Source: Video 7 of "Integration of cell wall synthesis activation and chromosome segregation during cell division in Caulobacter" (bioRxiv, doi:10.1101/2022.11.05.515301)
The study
The authors use time-lapse imaging, genetics, biochemistry and single-molecule tracking in the bacterium Caulobacter crescentus to examine FzlA, an essential division protein that binds FtsZ, and its relation to the cell wall synthesis enzymes FtsW and FtsI.

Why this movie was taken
It is one of several example time-lapses of cells overproducing FzlA (roughly 20-fold above wild type) in an otherwise wild-type background. FzlA was induced with 0.3% xylose for 1 h before and throughout imaging. Newborn swarmer cells were isolated by density centrifugation and placed on an agarose pad. Phase contrast, single panel, no fluorescent marker; cells appear dark on a grey background. One frame every 5 min for 4 h (49 frames). No clock or scale bar is visible in the first and last frames, and the scale of this movie is not stated.

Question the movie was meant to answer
How do the cell and any daughter cells grow, divide and look over 4 h when FzlA is overproduced?

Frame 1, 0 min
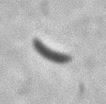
This is a single swarmer-fraction cell of Caulobacter crescentus, a crescent-shaped bacterium whose curvature depends on the crescentin filament along its inner, concave side. In wild-type cells, a swarmer sheds its flagellum, grows a stalk, starts replicating its chromosome and elongates. MipZ gradients spreading from the poles restrict FtsZ to near midcell, where its filaments recruit the division machinery. There FtsW polymerises glycan strands and FtsI crosslinks them, so new wall is built inward and the envelope narrows until a stalked and a swarmer daughter separate. FzlA binds FtsZ filaments, and that binding is essential for division (PMC5760450), which makes it a candidate link between FtsZ and these enzymes. Raising it about 20-fold asks whether its dose affects when, how fast and in what shape the cell divides.

The cell has already had an hour of xylose, so excess FzlA has probably accumulated, yet its outline looks normal: one smooth arc of nearly even width, with no pinch. It is long for a newborn, about 4.5 times its width, against about 2.7 times for the cell that opens the study's wild-type control movie. It may therefore be an unusually long swarmer or already some way into its cycle, which matters when judging how early it divides. No stalk is resolved, though this blurred image could miss a thin one.

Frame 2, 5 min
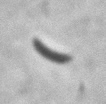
[5 min] The cell has not visibly changed: it keeps the same length, curvature and near-even width, with no pinch anywhere along its body. This is expected so early in the cycle. At a typical Caulobacter growth rate, five minutes of wall insertion would lengthen the cell by only a few percent, which the blurred edge of this image would hide. One pole looks slightly more pointed, but the difference is no larger than a small focus shift would give.

The lack of a pinch says that surplus FzlA has not driven immediate constriction in this newborn. That does not show whether FzlA can speed up constriction later, because in normal swarmers FtsZ is still low and clustered at the new pole, and it moves to midcell only after the chromosome origins begin to segregate. Excess FzlA therefore probably has few midcell FtsZ filaments to act on yet.

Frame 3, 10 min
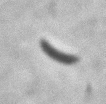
[10 min] The cell is still in its pre-constriction phase, with no measurable change in length, curvature or width and no pinch along its body. The cell did not swim or glide: its shift is matched by the background marks, so the field drifted and the cell stayed put on the agarose.

One pole still looks slightly more tapered than the other, as it did at 5 min. A difference that persists is less likely to be a passing focus shift, as I suggested then, but it could be ordinary pole shape or a slight tilt and does not identify the old or new pole. Without a visible stalk or any marker, the swarmer-to-stalked transition cannot be timed here. Surplus FzlA has now been present through ten minutes of imaging without visibly deforming the envelope, which fits the idea that it probably needs an assembled midcell FtsZ ring to act on.

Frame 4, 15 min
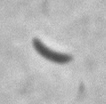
[15 min] The cell is beginning to elongate: since the start its arc has lengthened by about 2 to 3% and its body area by about 4%, a small gain but more than the frame-to-frame scatter. Wall synthesis is therefore active, and the smooth sides and constant width show that it is spread without distorting the envelope. No pinch has formed. Its displacement again matches that of the background marks, so this is field drift and not motility.

Fifteen minutes without a pinch is still too short to call a delay or an advance. In wild-type swarmers, the regulator CtrA holds the cell in G1 by blocking replication initiation and repressing *ftsZ* transcription, and clearing CtrA takes roughly this long or longer. Extra FzlA would not be expected to bypass that control. Because this cell started long, however, it could be in G1 or already past it, and nothing here marks the transition.

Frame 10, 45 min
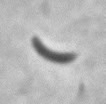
The cell is now clearly growing: its arc is roughly 10 to 15% longer than at 15 min, and the gain builds gradually across the half hour, consistent with continuous wall insertion. The more pointed pole has advanced further than the other relative to the pad, but slight sliding of the cell could cause that, so it does not locate the growth zone.

The cell also bends more deeply. Crescentin is known to bias wall insertion toward the outer, convex side, so lengthening along this scaffold could deepen the arc, though a slight roll on the pad would look similar.

No pinch has formed, so wall synthesis still shows only as elongation. In wild-type cells of this age, FtsZ is typically assembling near midcell, where it first directs some elongation before constriction. Excess FzlA may now have a ring to bind, but it has not produced visible early constriction.

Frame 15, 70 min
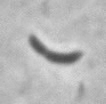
[70 min] The cell has begun to constrict while still elongating, so division wall synthesis is now visibly reshaping it. A slight narrowing appears at about 55 to 60 min and deepens in every frame, until the waist carries about a third less material than the rest of the body at 70 min. Meanwhile the arc has lengthened by roughly 20% since 45 min, so constriction has not replaced elongation.

Underneath, FtsZ and its bound FzlA have probably formed a ring that activates FtsW and FtsI to build wall inward. Onset at about an hour is well before the roughly 120 min seen in the wild-type control movie, but this cell started far longer. It begins to narrow at about 5.4 times its width, against about 4 in the control, so by size it is not premature.

The pinch lies about 37% of the way from the blunter pole. Caulobacter normally divides closer to the new pole, so that shorter side is probably the future swarmer and the tapered pole the old, stalked one, although no stalk is visible. Both halves remain smooth and of normal width, so excess FzlA shows no gross shape effect yet.

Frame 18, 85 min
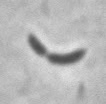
The cell has nearly divided: both flanks of the waist are notched by 75 min, only a thin, fainter bridge joins the halves by 80 min, and little more changes by 85 min. FtsW and FtsI are probably still building septal wall inward, with the outer membrane drawn in behind it. In other work on Caulobacter, the cytoplasm seals before the daughters separate, so this bridge could be sealed already or still open; this blurred image cannot tell.

The daughter ends look short and blunt, not drawn out. That suggests wall synthesis is directed mainly inward, whereas a slowly constricting *fzlA* mutant makes pointed poles (PMC5760450). From first narrowing to near closure took about 25 min, essentially the same as in the wild-type control movie. Excess FzlA therefore gives no obvious acceleration in this cell, though a modest difference would be lost at one frame every 5 min.

Both halves kept elongating while the waist closed, each by roughly 7 to 10% since 70 min. Their unequal lengths still fit a stalked and a swarmer daughter, and neither shows bulging or abnormal shape.

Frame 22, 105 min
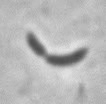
The two halves keep growing while the final step of division stays unresolved: each has gained roughly 10 to 15% in size since 85 min, and their phase density is steady, so they are adding mass and not just swelling. The junction has neither opened nor drawn out into a tether. They could still share an envelope, or they could be two daughters touching on the agarose; phase contrast cannot separate these.

If still joined, the slow steps are probably splitting of the septal wall and outer membrane fission, which in other Caulobacter work depend on wall hydrolases such as AmiC, its activator DipM (PMC10336132), and the Tol-Pal complex. Contact on its own does not mark a defect, because the wild-type control daughters also stay end to end for about 25 min after closure before sliding apart.

Both halves stay smooth, without bulges or a second pinch. Continued growth shows that the envelopes still hold turgor and that any harm from excess FzlA has not yet stopped wall synthesis.

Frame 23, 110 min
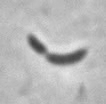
Both daughters shrink abruptly, breaking the steady growth seen until now. Within five minutes the shorter one loses about 12% of its projected area and turns clearly denser, while the longer one loses about 5% and darkens slightly. The combined phase signal falls by only about 3%, so the cytoplasm became more concentrated with little loss of bulk material. The background marks keep their place and contrast, which makes a field-wide drift or focus change unlikely.

Water leaving the cells explains this best: if the envelope became leaky to ions and small solutes, turgor would drop and the stretched wall would recoil. The new poles, where wall is being cut and membranes are closing, are a plausible place for such a breach, but none is visible. A tilt of the shorter half would shorten and darken it, yet would not readily shrink the longer half at the same moment. The study's other two FzlA-overproduction movies show the same sudden shrinking and darkening of one or both daughters soon after near closure, and the wild-type control does not, so this is probably a recurring fault linked to excess FzlA.

The angle between the halves also opens by about 10°, perhaps as the softened junction gives way. They remain in contact, without a bulge or a new pinch.

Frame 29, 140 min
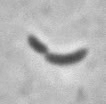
Growth has stopped in both daughters. Over these 30 min neither lengthens or gains phase signal measurably, although each had been adding roughly 3% every five minutes before the shrinkage. The shrunken state also persists, as lasting loss of turgor would predict and a passing tilt would not. Wild-type control daughters at the same stage go on elongating without a break, so a halt this complete is abnormal.

The shorter daughter is still the denser of the two, but it pales slightly from about 125 min, which may mean that its envelope is no longer holding its contents fully.

The facing poles now meet slightly off-axis, with the longer daughter's inner pole on the convex side of the junction. The shorter daughter has turned by a few degrees, which suggests a flexible bridge or separate cells pressed together. Growth cannot be driving this, so relaxation of the shrunken bodies or of the agarose is likelier. No gap appears, so final separation is unproven. Neither daughter pinches or bulges.

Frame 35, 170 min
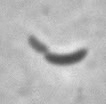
The shorter daughter is lysing, at least partially. Its phase density drops sharply between 140 and 155 min and then stays low, and it loses about 30% of its integrated phase signal with little change in length. Because the rod outline survives, the wall has not burst open; the contents have probably leaked through a breach too small or too brief to empty the cell. In *E. coli*, burst cells can likewise keep their shape as protein-depleted ghosts (PMC3869158). The loss follows half an hour of halted growth in a shrunken state, so leakage of small solutes may have come first and escape of larger molecules second.

The longer daughter's signal does not change over the same minutes, which rules out a focus change as the cause and shows that the two cytoplasms are sealed from each other. Cytoplasmic separation is therefore done, even if outer layers still join them at the junction.

The longer daughter keeps its contents but still does not grow. A wall defect at the new pole, or a septum closing on unsegregated DNA, could link excess FzlA to this damage. Neither is visible here.

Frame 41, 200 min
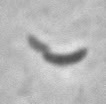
Neither daughter is building new mass, and neither starts a division. The longer one extends by about 5%, its inner pole creeping along the shorter one's convex side while its outer pole stays put. It also pales by a similar proportion, so its integrated phase signal is unchanged. It is therefore probably taking up water and swelling back from its shrunken state, with softening focus contributing; it is not growing normally. The greater overlap at the junction supports sealed compartments sliding past each other, but residual envelope could still link them.

The shorter daughter stays pale and rod-shaped without fading to an empty ghost, so it lost part of its contents early and now retains the rest, perhaps large structures such as the chromosome and wall. It shows no regrowth 45 min after the leak.

The longer daughter has no pinch about two hours after near closure, whereas in the wild-type control the longer daughter is already pinching about an hour after its own closure. Excess FzlA is not speeding a next cycle here, because the growth that should feed one has stopped.

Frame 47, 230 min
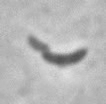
The longer daughter's envelope is now deforming near midcell: a small protrusion appears on its convex side at about 210 min, is clearer by 215 to 220 min and persists at 230 min, standing out by roughly a tenth of the cell's width. Its repeated appearance at the same place makes flicker unlikely, and this is the first outward bulge in this lineage.

The wall there has probably weakened locally, letting turgor push membrane outward, or the outer membrane has blebbed over an intact wall. The site is slightly toward the inner, new pole, about where FtsZ, FzlA and FtsW/FtsI would assemble for the next division, so misregulated septal synthesis or wall cleavage at a new ring is a plausible cause. Neither ring nor septum is visible, however, and no inward pinch has formed. Damage unrelated to FzlA is also possible.

The longer daughter stays much darker than its sister and keeps its integrated phase signal, so it has not lysed, and its length barely changes. A bulge in a cell that is not growing points to a weakening wall and not to faster synthesis. The shorter daughter remains pale, rod-shaped and in contact, without regrowth, as expected after lysis.

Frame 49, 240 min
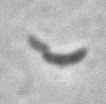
The lineage has stalled, with little visible change over these last ten minutes. The longer daughter's convex midcell protrusion persists at the same place, without clear enlargement beyond the focus changes, and its body stays dark. The envelope there is probably locally weakened but still closed, because a breach would be expected to pale the whole cell. No pinch opposes the bulge, so there is no sign of normal constriction about 155 min after the first division neared closure.

The shorter daughter has stayed pale without regrowing for roughly 85 min, consistent with lysis. The two bodies remain in contact, and final separation of their outer layers is still unproven.

Over four hours, this FzlA-overproducing cell constricted once, in a normal-looking way, and then failed just after near closure: both daughters shrank and stopped growing together, one lysed half an hour later, and the other survived without growing and bulged. Growth continued through constriction, so the fault appears at or after closure of the septum. Excess FzlA could upset septal wall synthesis or its coordination with wall cleavage or membrane closure, but this movie reports none of these directly.

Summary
In Caulobacter, FtsZ and its binding partner FzlA direct FtsW and FtsI to build wall inward at the division site, while wall cleavage separates the daughters. This FzlA-overproducing cell started long, elongated from the first 15 min and began to narrow at about 55 to 60 min. It reached near closure by 80 to 85 min, with blunt new ends, while both halves kept growing until 105 min.

Between 105 and 110 min both daughters shrank abruptly and darkened, most strongly the shorter, and growth stopped for the rest of the movie. Probably the envelope leaked small solutes and turgor fell. The shorter daughter, presumably the swarmer, then lost about 30% of its phase signal between 140 and 155 min and stayed pale, which indicates partial lysis and a cytoplasm sealed from its sibling. The longer one kept its contents, swelled slightly without gaining mass, and grew a convex protrusion near midcell from about 210 min, without a second constriction. The daughters stayed in contact to 240 min, so final envelope separation was never shown.

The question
The cell grows and constricts normally once, and its daughters then fail. Frames from 45 to 85 min show elongation followed by constriction over about 25 min, without drawn-out poles. From 110 min there is no net growth in either daughter; at 155 min one has lysed, as the authors' caption also says, and from 210 to 240 min the other bulges without dividing. In the wild-type control movie, narrowing also takes about 25 min and the daughters grow without interruption and divide again. The other two FzlA-overproduction movies show the same abrupt shrinkage and halt in one or both daughters, so the damage is probably linked to excess FzlA. Acceleration is not evident in this cell: the study reports mean constriction rates of 19.8 against 16.9 nm/min, a difference too small to see in one cell at 5 min per frame. Constriction came earlier than in the control, but the cell was already much longer at the start.

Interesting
First, both daughters shrank in the same five minutes, about 25 to 30 min after near closure. A breach where the new poles are being split could drop turgor in both, especially if they still shared an envelope or a narrow channel. Confidence is high in the shrinkage and halt, moderate in turgor loss, low in the site. Faster imaging with a membrane-potential dye, cytoplasmic GFP and a periplasmic marker would show which layer fails first.

Second, only the shorter daughter went on to lyse. It had shrunk more, so it may have held the larger breach, or its septum may have closed on DNA. Confidence is high in the loss of contents, low in the cause. Propidium iodide and a DNA stain would separate these, and many divisions are needed to learn whether the swarmer side is usually the one that lyses.

Third, division was unusually unequal: the shorter half was about 37% of total length, against about 45% in the control movie and 43 to 47% in the other two FzlA movies. Excess FzlA therefore need not shift ring placement, and the long starting cell may explain it. Confidence is moderate in the measurement, low in the cause. Measure daughter ratios against birth length in many cells with and without xylose induction, with labelled MipZ and FtsZ.

Fourth, the longer daughter bulged near midcell while not growing. Unbalanced wall synthesis and cleavage at a new ring could weaken the wall, but an outer-membrane bleb is possible. The protrusion is fairly certain, its cause is not. Image FtsZ, fluorescent D-amino acids and an outer-membrane marker, and test FzlA mutants unable to bind FtsZ.

